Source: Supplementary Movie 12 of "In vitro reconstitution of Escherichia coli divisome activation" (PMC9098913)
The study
The authors put purified E. coli cell division proteins on glass-supported lipid bilayers and use fluorescence microscopy to compare wild-type FtsA, a membrane anchor for FtsZ filaments, with the hyperactive mutant FtsA R286W. There are no cells in the frames.

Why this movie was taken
It is one of the acceptor-photobleaching (FRAP/FRET) experiments, here with FtsA R286W plus 1.25 µM unlabelled FtsZ. FtsA R286W is labelled in equal amounts with Cy5 (FRET acceptor, top row) and Cy3 (FRET donor, bottom row), both shown in grey. Columns, left to right: 0.1, 0.2, 0.4 and 0.8 µM FtsA R286W. According to the methods, five frames are taken before a rectangular region is bleached in the Cy5 channel; Cy5 then reports protein exchange and diffusion, and any change in Cy3 there reports how close labelled FtsA molecules are. One frame per second; printed clock 00:00 to 00:39 min. Scale bars 5 µm.

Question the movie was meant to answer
How do the Cy5 and Cy3 signals of FtsA R286W behave in the bleached region over time, and how is the protein arranged on the membrane at each concentration when FtsZ is present?

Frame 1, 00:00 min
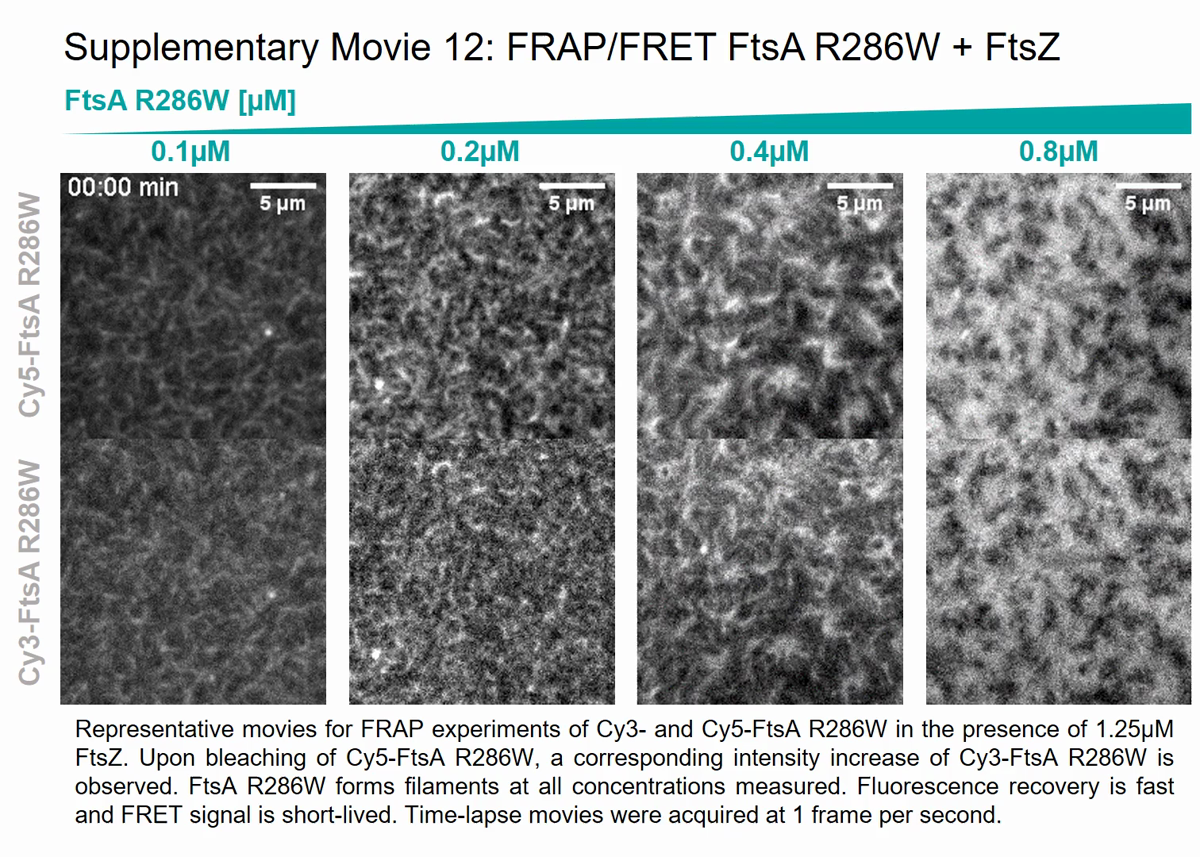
FtsA R286W is holding unlabelled FtsZ filaments on the bilayer, and since only FtsA carries dye, the pattern shows the anchor and reveals FtsZ only indirectly. From other work, FtsA binds membrane through a C-terminal amphipathic helix and grips the C-terminal peptide of FtsZ, whose GTP-driven filaments treadmill. FtsA also self-associates, and R286W is thought to alter or weaken those contacts, favouring a more active state.

Before bleaching, FtsA R286W is already organised at every concentration. At 0.1 µM it traces a sparse mesh of thin filaments; at 0.2 µM, a denser weave of short, curved segments; at 0.4 µM, broader, brighter curved bundles. At 0.8 µM it covers most of the membrane, leaving small irregular gaps, probably because anchor also fills the space between FtsZ filaments. Cy5 and Cy3 patterns largely match, as expected if the labelled pools mix in the same structures, but this resolution cannot show molecular contact.

FRET can. Where the dyes lie within a few nanometres, Cy5 drains energy from Cy3, so destroying Cy5 should brighten Cy3 locally. Cy5 return will then report how fast FtsA exchanges or diffuses, and the fading of any Cy3 gain how soon intact acceptors rejoin the donors. A single frame cannot show treadmilling or turnover.

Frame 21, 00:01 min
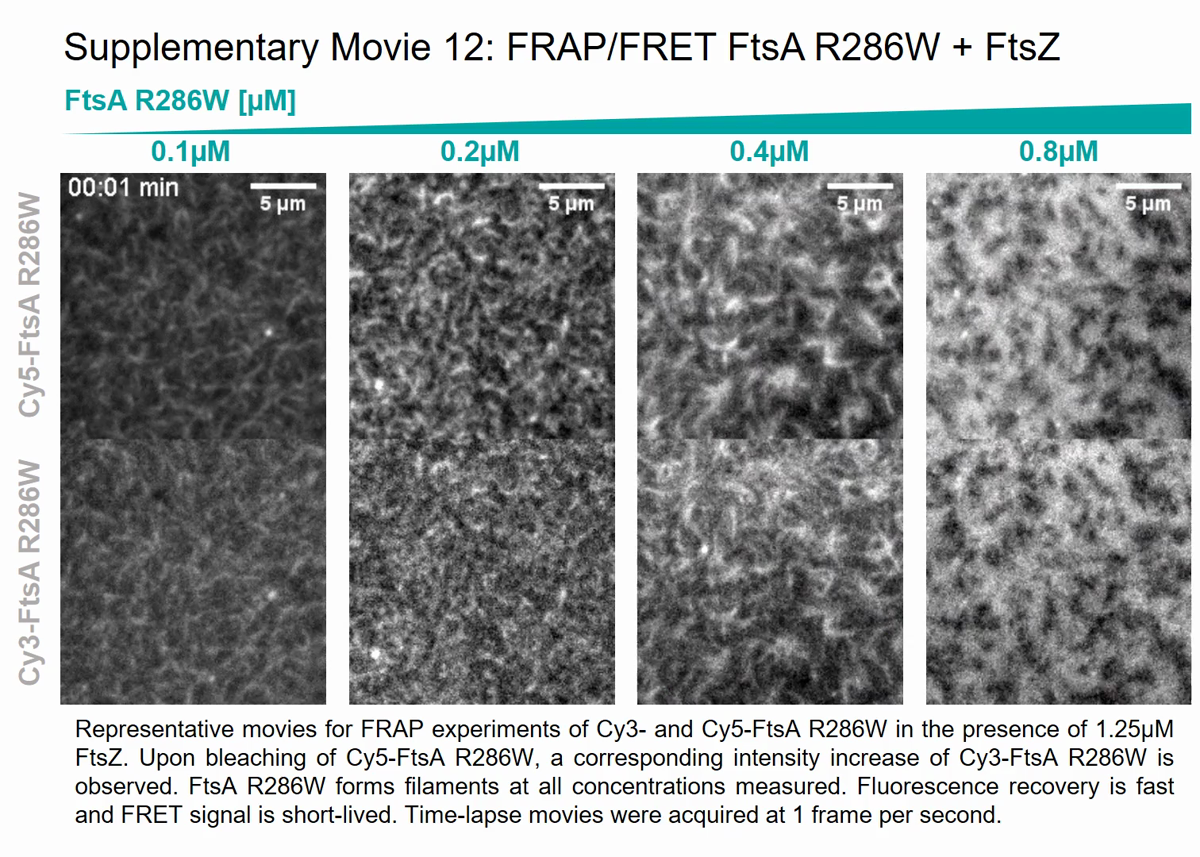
The FtsA R286W-FtsZ network keeps its overall architecture over this one-second step, and no bleached rectangle has appeared, so this is still the pre-bleach baseline. At 0.4 µM the main curved bundles and bundle-poor areas remain recognisable in both Cy5 and Cy3, with only small changes in the shape and brightness of individual segments. At 0.8 µM the larger gaps in the anchor layer persist. The finer filaments at 0.1 and 0.2 µM look busier, but they too can largely be matched from one frame to the next, with camera noise blurring the match most at 0.2 µM in Cy3.

This fits what is known of FtsZ on bilayers: treadmilling advances filament ends by only tens of nanometres per second (PMC7320174, PMC5979038), too little to remodel a micrometre-scale pattern in one second. Stable bundles do not mean stable molecules, though. FtsA could be detaching, rebinding or diffusing along them while replacements keep the pattern intact, which only the bleach can reveal.

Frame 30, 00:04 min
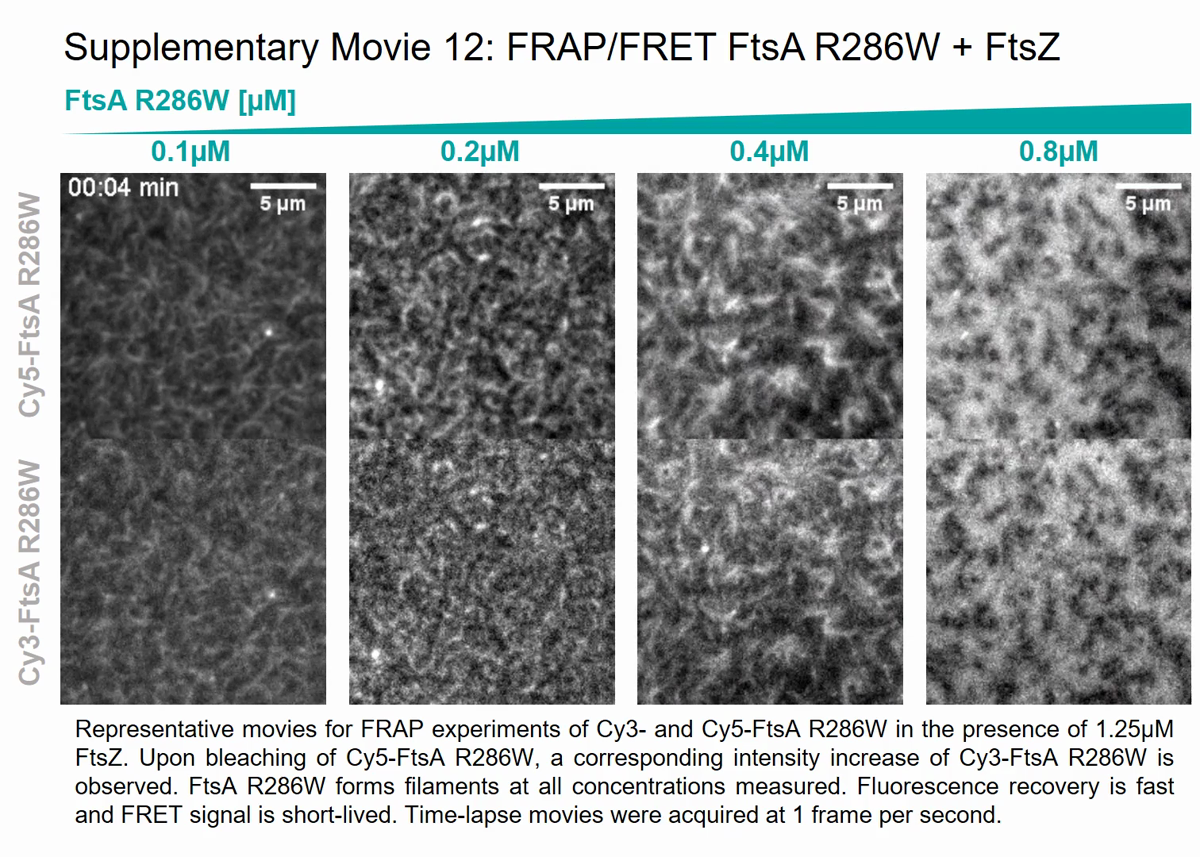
The FtsA R286W-FtsZ network is still at its pre-bleach steady state, but the thinner filaments now show slow remodelling. At 0.2 µM, the anchor shifts from one set of short curved segments to another over three seconds: an arc rounds up into a small, ring-like loop and neighbouring arcs brighten, with partial matches in the noisier Cy3 channel, so noise alone is unlikely to explain it. Treadmilling at tens of nanometres per second would move an end only about 100 nm in this time, so filament bending, sliding, or attachment and loss of segments probably contributes too.

At 0.4 µM, the main bundles hold their positions while details within them shift, and at 0.8 µM the larger gaps persist. Wider bundles and denser coverage probably average out individual filament turnover. No region has abruptly lost Cy5 or gained Cy3, so molecular proximity and FtsA exchange remain untested. This is the fifth baseline frame; the bleach should come next.

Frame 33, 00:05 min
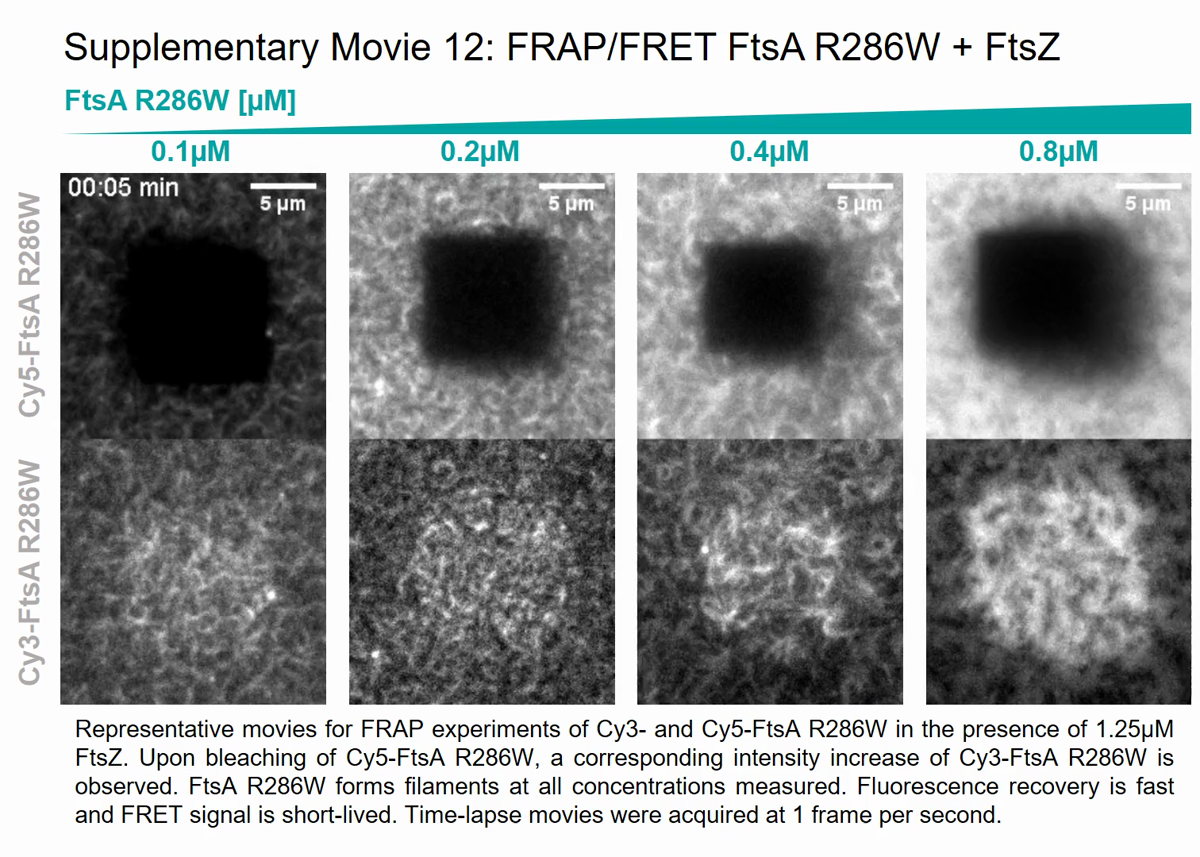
Bleaching destroys the Cy5 acceptor in a square patch some 11-13 µm across, and Cy3-FtsA R286W brightens in the matching patch at all four concentrations. Cy3 donors were therefore passing energy to Cy5 on neighbouring molecules within a few nanometres. Fresh recruitment is an unlikely cause, as the rise fits the bleached area within about a second, and at 0.1 µM the unbleached surroundings keep their Cy3 level. Self-association of FtsA, packing along shared FtsZ filaments and, at 0.8 µM, simple crowding could each bring the dyes that close.

The anchor has not left: inside the patch Cy3 still outlines fine filaments, curved bundles at 0.4 µM and a gapped layer at 0.8 µM. The bleached patch also supplies a near-zero Cy5 reference. Measured against it, even the dimmest parts of the unbleached 0.8 µM layer keep more than four-fifths of the average signal. The gaps there are therefore not bare membrane but slightly anchor-poor areas, although optical blur also fills them in. The Cy3 patch stands out most at 0.8 µM, but display rescaling in the three higher concentrations prevents ranking FRET efficiency by eye.

The Cy5 boundary is softer on one side, especially at 0.4 and 0.8 µM, where it spreads over about 4 µm against 2 µm opposite. Mobile FtsA probably mixed across it during bleaching, although uneven laser exposure could also blur it.

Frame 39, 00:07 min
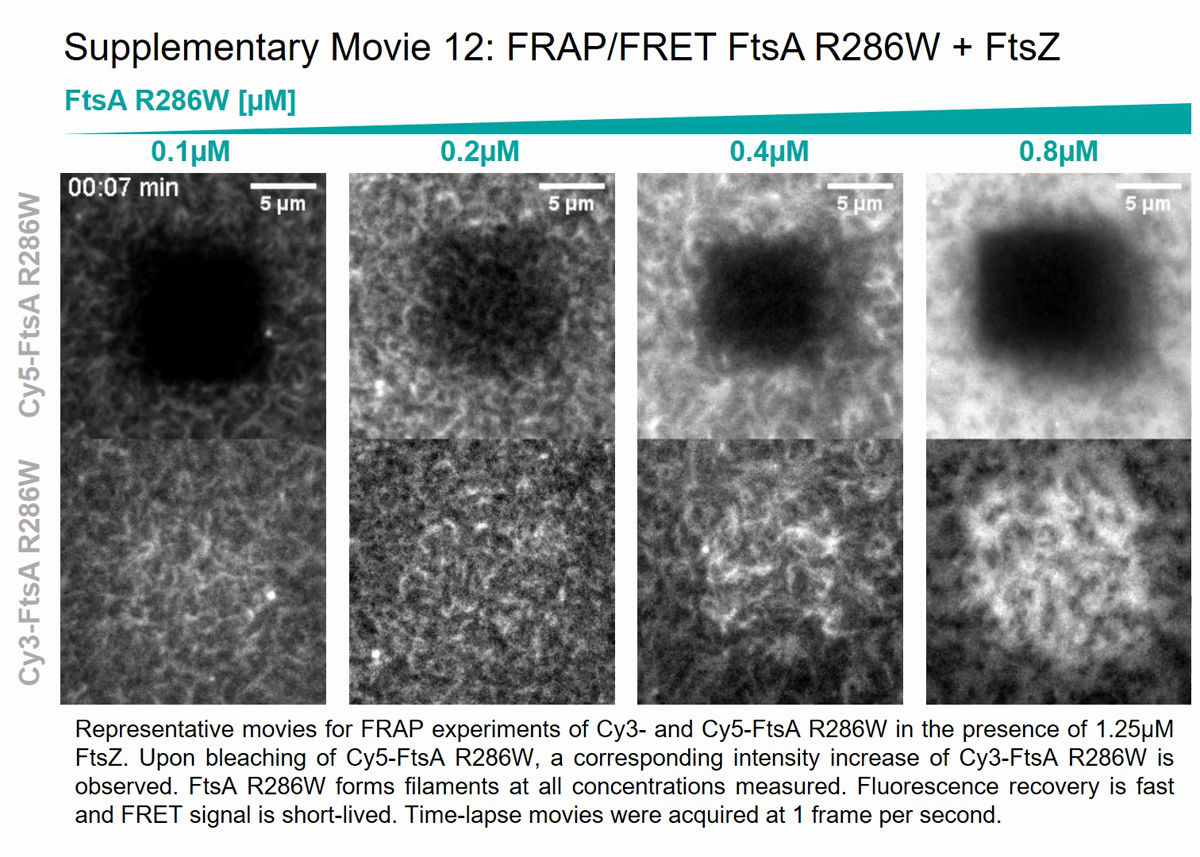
Intact Cy5-FtsA R286W is already re-entering the bleached patch, fastest at 0.2 µM, where signal returns across the whole interior within about a second and by two seconds, at roughly half its former level, outlines filaments. The centre gains as much as the border, which points to exchange with protein in solution, because slow lateral diffusion would fill inward from the edges. Cy3 in the 0.2 µM patch has lost about half its gain as returning acceptors begin quenching donors again, yet several curved segments keep their positions. The filaments therefore outlast at least some of the anchors decorating them.

At 0.4 µM, Cy5 has recovered only about a quarter and most of the Cy3 gain persists. At 0.8 µM recovery is slower still: the Cy5 patch is slightly shallower, carries no trace of the network yet, and Cy3 stays strongly raised. At 0.1 µM the Cy5 patch is still black because its signal lies below the display cut-off, so dark here does not mean unrecovered. Cy3, which is not cut off, has already given up over a quarter of its gain, so intact acceptors are arriving there too, but more slowly than at 0.2 µM. Turnover therefore does not simply slow as FtsA concentration rises. Slower replacement at high coverage could reflect FtsA self-association or crowding.

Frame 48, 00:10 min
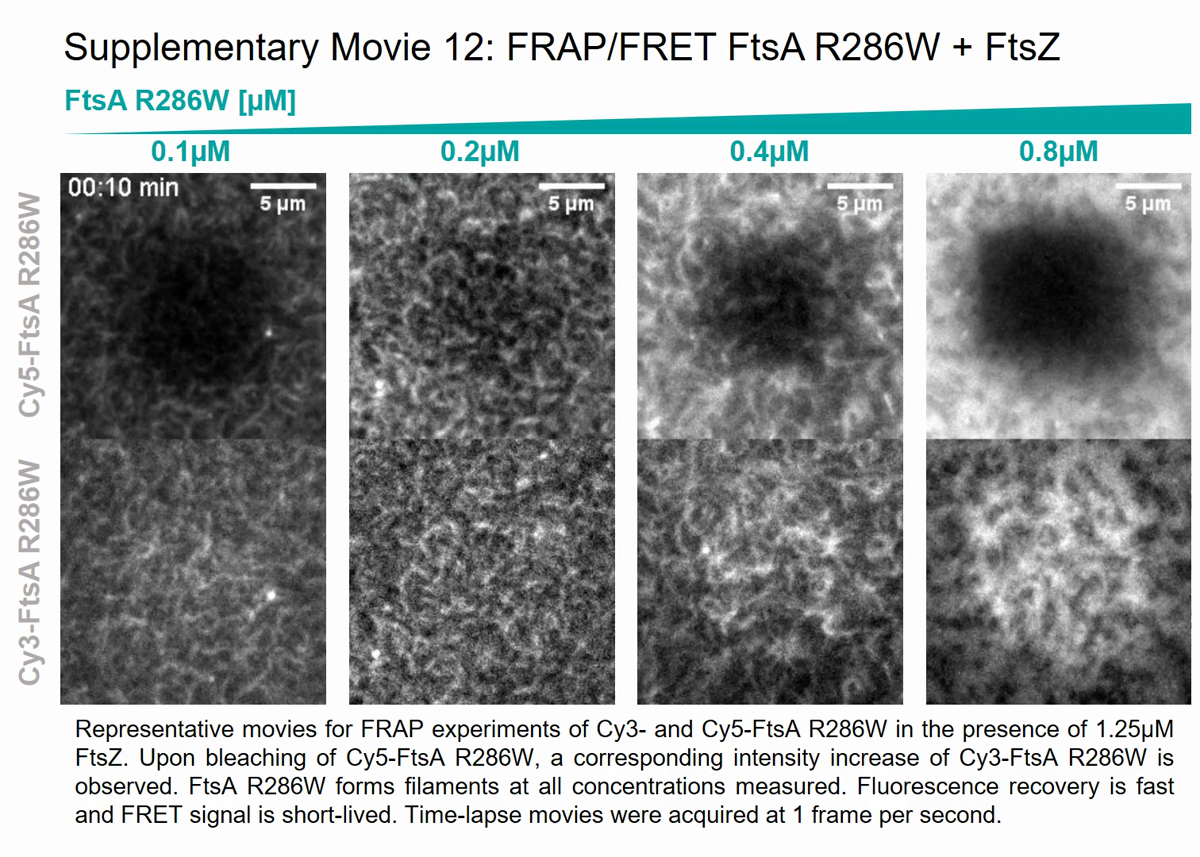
Intact Cy5-FtsA R286W keeps replacing bleached anchors, and at 0.2 µM the patch now nearly blends into its surroundings five seconds after the bleach. Returning Cy5 there traces the same curved segments that Cy3 marks, so fresh anchors are loading onto filaments already present. The Cy3 gain has largely gone, as expected once intact acceptors sit beside donors again.

At 0.1 µM, signal has now risen above the display cut-off across the former black interior and marks faint filaments at somewhat under half their former strength, so replacement is slower there than at 0.2 µM. At 0.4 µM, Cy5 is about half recovered and outlines bundles throughout the patch, while the Cy3 patch is less distinct.

At 0.8 µM, the Cy5 patch rounds at its corners, and its boundary has blurred by about a micrometre, so anchors do move sideways across it. That distance is too short to reach the middle of a patch this wide. The centre nevertheless regains an even haze of Cy5 at nearly the same pace as the border, so exchange with solution, or a very fast-moving membrane pool, probably does most of the refilling. Little of that Cy5 follows the network yet, and Cy3 stays raised over similar gaps. Anchors held in the dense network may exchange more slowly than loose ones, through crowding or FtsA-FtsA contacts.

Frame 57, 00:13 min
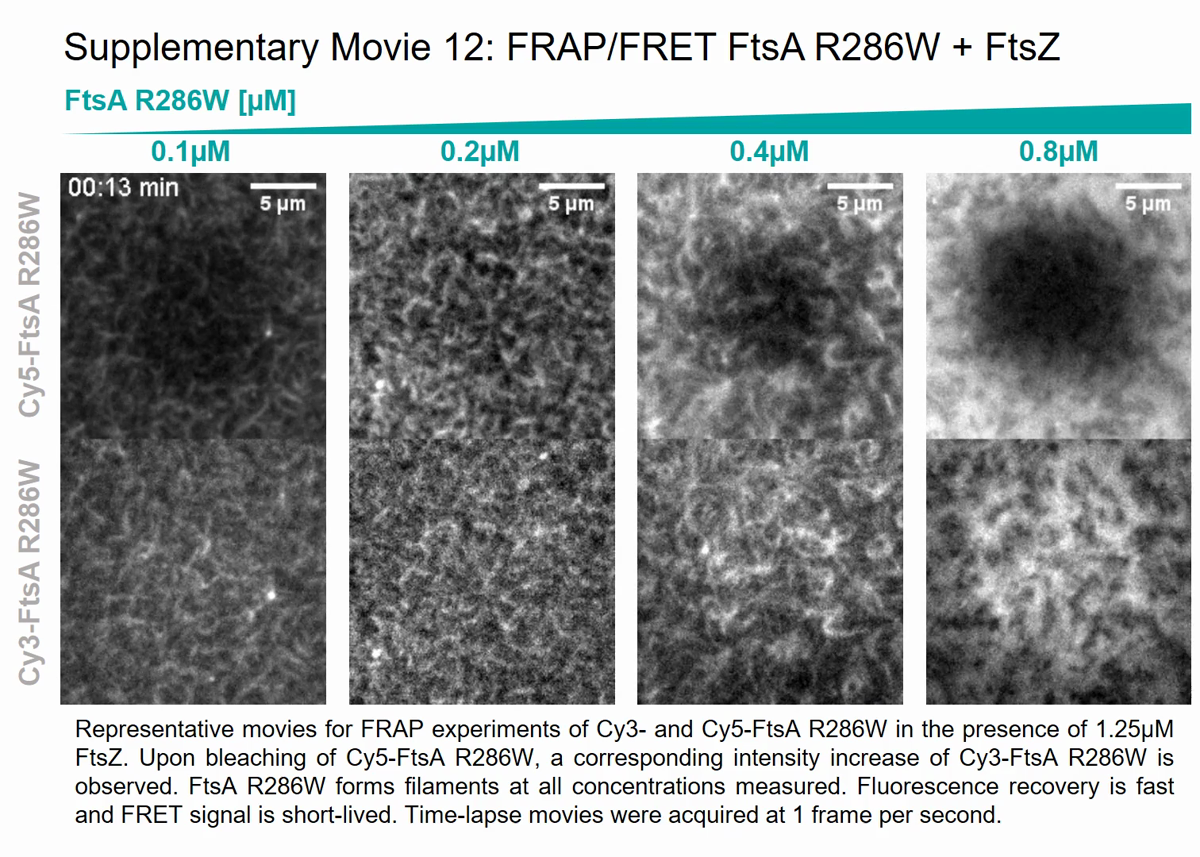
The FtsA R286W layer keeps renewing its molecules while much of the pattern at 0.4 and 0.8 µM stays put. Eight seconds after the bleach, the 0.2 µM patch is about nine-tenths recovered and can barely be picked out in Cy5, and Cy3 is nearly even across the field, so most donors there probably have intact acceptors beside them again. At 0.1 µM, Cy5 filaments now cross the whole patch but remain clearly dimmer than outside, at roughly 60% of their former strength. The leanest layer is therefore not the fastest to renew.

At 0.4 µM, Cy5-bearing strands cross the dark region, which grows shallower rather than narrower. Several bright curved bundles in the Cy3 patch hold their positions throughout, so the scaffold outlasts many of its anchors. Cy3 there is still raised, with about a third of its gain left.

At 0.8 µM, the Cy5 deficit has rounder corners and a graded rim, but its width hardly changes and the centre keeps pace with the border. The overall Cy5 level there is about halfway back, whereas the network pattern has regained only about a fifth of its strength. Exchange from solution probably supplies most of the return, with lateral movement smoothing the edge. Cy3 remains raised over the gapped network, matching the shortage of intact acceptors.

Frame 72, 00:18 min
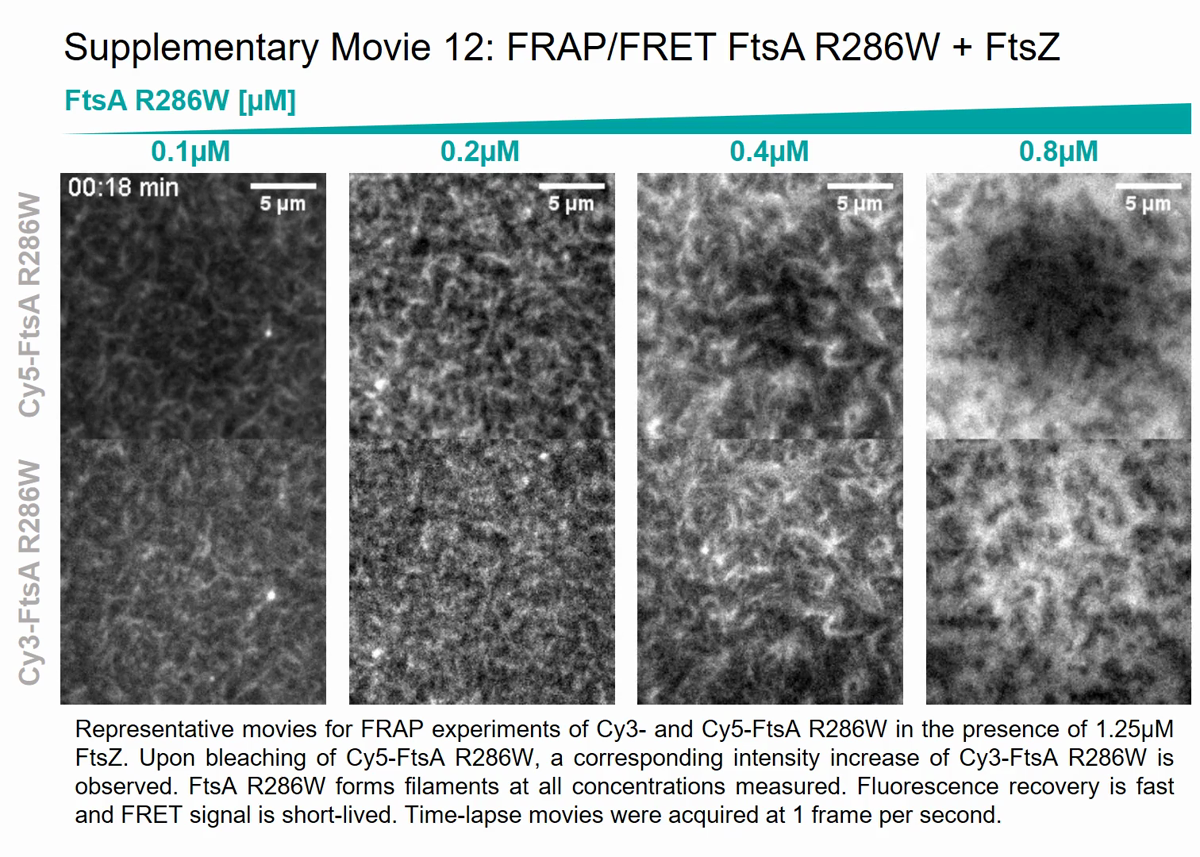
Replacement of bleached FtsA R286W is slowing as the remaining deficits shrink, with full renewal still furthest off at 0.8 µM. Thirteen seconds after the bleach, Cy5 at 0.4 µM now marks curved bundles through the whole patch at about four-fifths of their former strength, leaving a patchy dimming. Cy3 there is flattening toward its surroundings, so acceptors are probably back beside most donors. Several bundles and small loops persist in both channels, so new anchors are again occupying an existing scaffold.

At 0.8 µM, the Cy5 deficit is shallower and a fine texture now crosses the centre, but that texture has only about 40% of its full contrast. Centre and border are recovering almost together, while the boundary has blurred by only 1-2 µm. Lateral movement alone therefore cannot explain the return to the centre, and exchange with solution probably leads. The Cy3 gain persists but its edge is less distinct, and many gaps in the network keep their positions.

The 0.2 µM layer has essentially finished recovering. The 0.1 µM layer has not: its filaments are about four-fifths recovered and the patch is still visibly dimmer, so it follows a course much like that at 0.4 µM.

